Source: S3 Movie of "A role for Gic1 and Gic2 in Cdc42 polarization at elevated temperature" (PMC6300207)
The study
The authors film living haploid budding yeast (Saccharomyces cerevisiae) to ask what Gic1 and Gic2, two proteins that bind active Cdc42, do when cells set up polarity at 37°C. Cells lacking both were already known to grow poorly at this temperature; spontaneous suppressor mutants were picked as colonies that grew at 37°C.

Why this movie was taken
To compare wild-type cells (top row, WT) with gic1Δ gic2Δ cells carrying a suppressor mutation (bottom row, suppressor). Green: Whi5-GFP, a cell cycle marker that is nuclear in early G1 and leaves the nucleus at commitment to the cycle. Red: Bem1-tdTomato, a polarity protein. Cells were arrested in G1 with mating pheromone at 24°C, washed, and filmed at 37°C. Spinning-disk confocal, maximum projections of 17 planes, one frame per min. The clock runs 00:00 to 00:50; the caption calls it min:s, but the stated interval and 51 frames imply h:min, so about 50 min. Scale bar 5 µm.

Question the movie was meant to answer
How do the two markers behave over time in suppressor cells compared with wild type?

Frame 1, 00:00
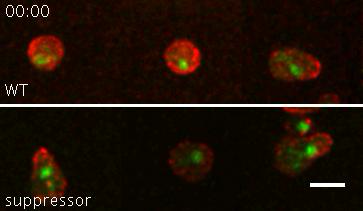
Each of these haploid cells is about to choose one site on its cortex for a bud. From other work, G1 cyclin Cln3-Cdk1 starts to phosphorylate Whi5, Whi5 leaves the nucleus and frees SBF to transcribe CLN1/2, and rising Cdk1 activity then promotes polarization. Bem1 is a scaffold that joins the Cdc42 activator Cdc24 to the effector kinase PAK, so Cdc42-GTP recruits more of its own activator and the patch grows by positive feedback. Gic1 and Gic2 bind Cdc42-GTP and help this succeed at 37°C. The test is whether suppressor cells lacking both still gather Bem1 into one patch, and when they do so relative to Whi5 exit.

Just after washout, the cells are still in G1: nearly all hold a compact nuclear spot of Whi5, though it is fainter and more spread in the leftmost wild-type cell. No cell has a clear, compact Bem1 bud-site patch. Bem1 lies around the cortex of the round cells, while the pear-shaped cells in both rows carry more of it at their narrowed ends, probably left over from pheromone-driven (shmoo) growth. That old polarity must not be mistaken for a new bud site. Bem1 looks dimmer in some suppressor cells, but one frame cannot establish lower abundance.

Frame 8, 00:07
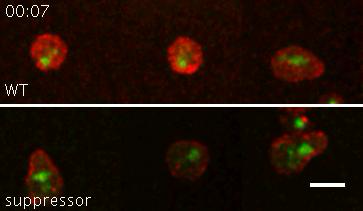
The cells dismantle their old mating polarity before building a bud site, and they do so while still in G1. In the pear-shaped wild-type cell, Bem1 fades from the narrowed tip within about four minutes and ends up nearly even around the cortex. Bleaching alone would not remove this tip bias. In the pear-shaped suppressor cells the tip signal also weakens, less steadily, with brief Bem1 spots that appear and vanish within a minute or two. Without pheromone, Gβγ-Far1 probably no longer anchors Cdc24 at the tip. The shift to 37°C may add to the loss, since heat stress transiently depolarizes yeast.

Whi5 stays nuclear in both strains, so these cells have not visibly passed commitment. The leftmost wild-type cell shows a compact Whi5 spot again, so its earlier faint signal was not exit. No main cell holds a stable new patch; the small suppressor cell's Bem1 spot beside its nucleus flickers too much to call one.

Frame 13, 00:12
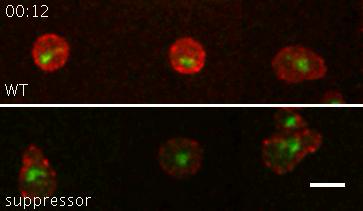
The cells remain in G1 and unpolarized about 12 minutes after the movie began. Every main cell in both strains keeps Whi5 in its nucleus, so SBF is probably still largely restrained and Cdk1 activity too low to drive firm polarization. The changing shape of the Whi5 signal, such as its rounding up in the pear-shaped wild-type cell, probably reflects nuclear movement rather than exit.

Bem1 does not yet concentrate at one site. In wild-type cells it stays spread around the cortex, but the middle cell leans steadily: individual spots flicker, yet the cortex toward its nucleus has held more Bem1 than the rest in nearly every minute so far, a weak bias of less than twofold. The left cell shows no such steady lean, so nearness to the nucleus alone does not explain it; an old landmark or a remnant of the mating response could. The pear-shaped suppressor cells show several small Bem1 spots along their flanks and neck by 00:12, not one dominant patch. These may be small Cdc42-Bem1 clusters that form without winning the competition, though noise in a dim signal could contribute. The small suppressor cell's bright spot faded within about two minutes, confirming it was transient.

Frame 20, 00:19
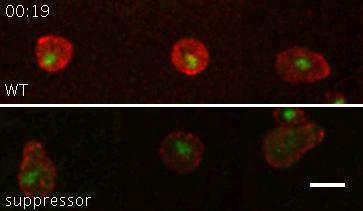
The first cell to pass commitment is a suppressor cell. In the right-hand pear-shaped one, nuclear Whi5 weakens from about 00:16 and by 00:19 is spread almost evenly through the cell. Its small neighbour keeps a bright nuclear spot, so neither bleaching nor focus explains the loss. Cln-Cdk1 has probably phosphorylated Whi5 enough for net export, releasing SBF. Whi5 also looks dimmer in the left pear-shaped suppressor cell, but it is not clearly out.

As Whi5 leaves, the committed cell loses most of its scattered Bem1 spots and carries more Bem1 at its narrowed end, with a small tip spot at 00:19. This could be rising Cdk1 activity favouring one cluster, but it is not yet a stable patch.

Wild-type cells all keep nuclear Whi5. The pear-shaped one gathers Bem1 at its tip at 00:13, loses it, regains it strongly at 00:16, then spreads it into an arc. Clusters can therefore form there before Whi5 exit without holding, perhaps guided by remnants of the old mating site.

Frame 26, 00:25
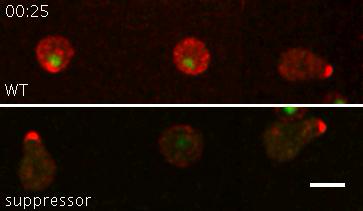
Both strains now polarize: three pear-shaped cells each build one dominant Bem1 patch at the narrowed end, around or after the time Whi5 leaves the nucleus. The suppressor cells therefore do this without Gic1 or Gic2. In the wild-type cell, a Bem1 arc forms at 00:21 when about half the nuclear Whi5 remains, then becomes a bright cap as Whi5 disperses by about 00:24. In the left suppressor cell, nuclear Whi5 has been draining since about 00:16, is half gone by about 00:19 and is lost by 00:21, as Bem1 forms an arc along one flank of the neck that becomes a tip cap at 00:22. The right one, out by 00:19, carries a weak Bem1 arc that slides from the flank of its neck to the tip over 00:20-00:22, and gains a strong patch only at about 00:24, so its delay is longer.

Bem1 dims elsewhere as each patch brightens, consistent with positive feedback letting one cluster outcompete the rest. Remnants of the mating site probably bias the location.

The round suppressor cell has lost about half its nuclear Whi5 by 00:25, so it is probably committing, yet it has no patch. The round wild-type cells keep nuclear Whi5; the left one's Bem1 accumulation beside its nucleus at 00:25 is not yet distinguishable from earlier flicker.

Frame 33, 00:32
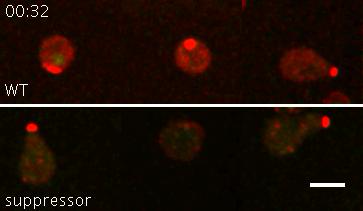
The round wild-type cells now polarize without a mating tip to guide them. In the middle one, nuclear Whi5 halves between 00:26 and 00:27 and is almost gone by 00:29. At 00:29 Bem1 appears as two dense, touching clusters, and by 00:30 only one compact patch remains and holds its place. The clusters either merged or one lost to the other; in wild-type yeast, rival clusters typically coexist for only about 1.5 minutes while drawing on a shared pool [PMC4728132]. The patch lies opposite the side Bem1 favoured earlier, so that bias, which had faded, did not predict the winning site. In the left cell, Bem1 shifts between spots and arcs until 00:28, then forms a strong arc by 00:30 that tightens as Whi5 fades, though some Whi5 is still nuclear.

The round suppressor cell loses nuclear Whi5 by about 00:28 yet shows only faint, scattered Bem1 spots at 00:32. Commitment has therefore not brought prompt polarization here, though one cell cannot show that suppressors are generally slower.

In all three pear-shaped cells, the Bem1 cap tightens into a compact dot just beyond the tip and persists, probably marking an emerging bud, although no outline confirms it. In the right suppressor cell two dim spots also persist in the mother body throughout; they stay far weaker than the cap and may be internal.

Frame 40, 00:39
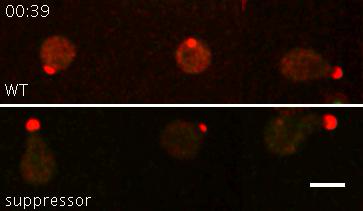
The last unpolarized cell now chooses its site: the round suppressor cell gathers Bem1 into a faint cortical arc at 00:34, a dense patch by 00:36 and a compact dot at the cell's edge by 00:38. It lost nuclear Whi5 by about 00:28, so polarization lagged by roughly 6-8 minutes. With the right pear-shaped cell, two of three suppressor cells show such a lag, whereas the wild-type cells polarized before, or within about two minutes of, Whi5 exit. Positive feedback thus still yields one winner without Gic1/2, but probably takes longer to ignite; six cells cannot settle this.

The left wild-type cell reverses that order: its Bem1 arc was established before nuclear Whi5 disappeared between 00:34 and 00:36, and has since tightened into a protruding dot.

The pear-shaped cells are probably growing buds. Their Bem1 dots enlarge and move outward, and by 00:38-00:39 the right-hand one in each row is notched on the mother-facing side, as expected if Bem1 lines the growing bud's far cortex.

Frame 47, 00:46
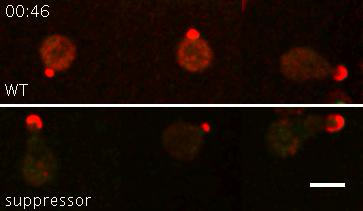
The committed cells are now growing buds, and Bem1 travels outward with each growing tip. In the pear-shaped cells, the compact dots open into crescents lining the far cortex around a darker interior, which supports the earlier bud reading. Since 00:39 the far edge of Bem1 has moved about 0.7-0.9 µm away from the mother in these three cells, at similar rates in both strains. The right suppressor bud grows mainly in length: its Bem1 outline extends from about 2 to 2.7 µm along the bud axis while its width stays near 2.3 µm, and its crescent almost encircles the bud by 00:46. Cdc42 there is probably directing actin cables and exocyst-dependent secretion to the tip, so bud growth proceeds without Gic1/2 once a site is established.

The younger buds trail. The middle wild-type cell's Bem1 moves from its rim to a cap outside the mother by 00:44-00:46, while the dots on the left wild-type and round suppressor cells move outward only about 0.3-0.4 µm. Each cell keeps one dominant site; the bright spot beside the pear-shaped wild-type cell at 00:44 lasts one frame, so it is not a second bud.

Whi5 does not visibly return to any nucleus, consistent with Cdk1 remaining active.

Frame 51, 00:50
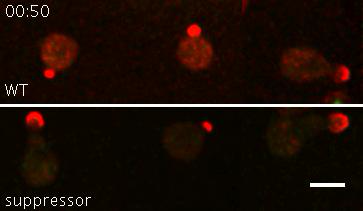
The cells keep growing the buds they have started, at different stages in both strains. In the right suppressor bud, Bem1 goes from a strong far-side crescent to a more even shell by 00:49-00:50, while the bud's far edge advances about 0.7 µm in four minutes, the largest step in the field. This may be growth starting to spread over the bud surface, as when Clb-Cdk1 shifts yeast from apical to isotropic growth, but a tilted bud in projection could look similar. The left suppressor and pear-shaped wild-type buds keep Bem1 at their far tips. The middle wild-type cell's Bem1 rounds up and moves outward. The two youngest sites, on the left wild-type and round suppressor cells, are still compact dots but move outward by about 0.3-0.4 µm, much like the pear-shaped wild-type bud, so they too are probably growing.

Whi5 stays out of these nuclei, while a neighbour at the edge of the wild-type field still shows a spot, so the marker remains detectable.

Overall, all three suppressor cells lose nuclear Whi5, then hold one dominant Bem1 site, two of them late. Without unsuppressed gic1Δ gic2Δ cells here, the movie cannot show how much the suppressor restores.

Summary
Haploid yeast released from pheromone must commit to the cycle, then choose one bud site. From other work, Cln-Cdk1 drives Whi5 out of the nucleus and promotes polarization, while Bem1 links active Cdc42 to its activator so that a cluster reinforces itself. At 00:00 Whi5 is nuclear and Bem1 is cortical, enriched at old mating tips. That bias fades by about 00:07, and transient Bem1 clusters come and go through about 00:20. Whi5 then leaves: about 00:16-00:28 in the three suppressor cells and 00:21-00:36 in the three wild-type cells. By 00:25 each pear-shaped cell has one Bem1 cap at its narrowed end. The round wild-type cells establish sites by about 00:30, the middle one after two touching clusters become one; the round suppressor does so by 00:36. Bem1 elsewhere dims as the sites win, consistent with competition. Bem1 then moves outward in every cell, forming crescents on the larger buds by 00:46-00:50, while the youngest sites remain dots that advance more slowly.

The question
Suppressor cells show the same basic sequence as wild type: nuclear Whi5 and scattered Bem1 (00:00, 00:12), then lost nuclear Whi5 and one dominant, lasting Bem1 site (00:25, 00:39), which becomes a growing bud in at least the pear-shaped cells (00:50) and probably in the round one. They therefore polarize at 37°C without Gic1/2. Timing may differ: two of three suppressor cells polarize roughly 5-8 minutes after Whi5 is fully out, whereas wild-type cells do so before it or within about two minutes. In the paper's companion movie of unsuppressed gic1Δ gic2Δ cells, all six lose nuclear Whi5, but three form no lasting site in the 20 or so minutes that follow. Three of three suppressor cells polarizing fits rescue, but these are small sets of chosen cells, so neither the frequency nor a residual delay is established.

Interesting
1. Commitment and polarization can separate in both directions. Counting from the loss of half the nuclear Whi5 to a lasting Bem1 patch, the suppressor cells take about 3, 7-8 and 11 minutes; the wild-type cells take about -3, 0-1 and 2. Polarization may need a different Cdk1 threshold, or ignite slowly without Gic1/2. Confidence is moderate for the events, low for a strain difference with three cells each. Test: time both markers in many cells, including the unsuppressed mutant, and titrate Cdk1 activity.

2. All three pear-shaped cells bud at the old mating tip after its Bem1 has dispersed. Something else there, such as septins, Rsr1 landmarks or membrane shape, may retain the position. Confidence is high for the reuse, low for the cause. Test: delete RSR1, image septins, or shape cells in microwells.

3. The middle wild-type cell leans its Bem1 toward one side for about 20 minutes, loses that lean, then polarizes on the opposite side, where two touching clusters at 00:29 become one by 00:30. A weak early bias may thus not feed the Cdk1-dependent loop that picks the site. Confidence is high for the sequence in this cell, low for generality; merging and competition cannot be told apart at one frame per minute. Test: film Bem1 and active Cdc42 every few seconds through Whi5 exit in many round cells.

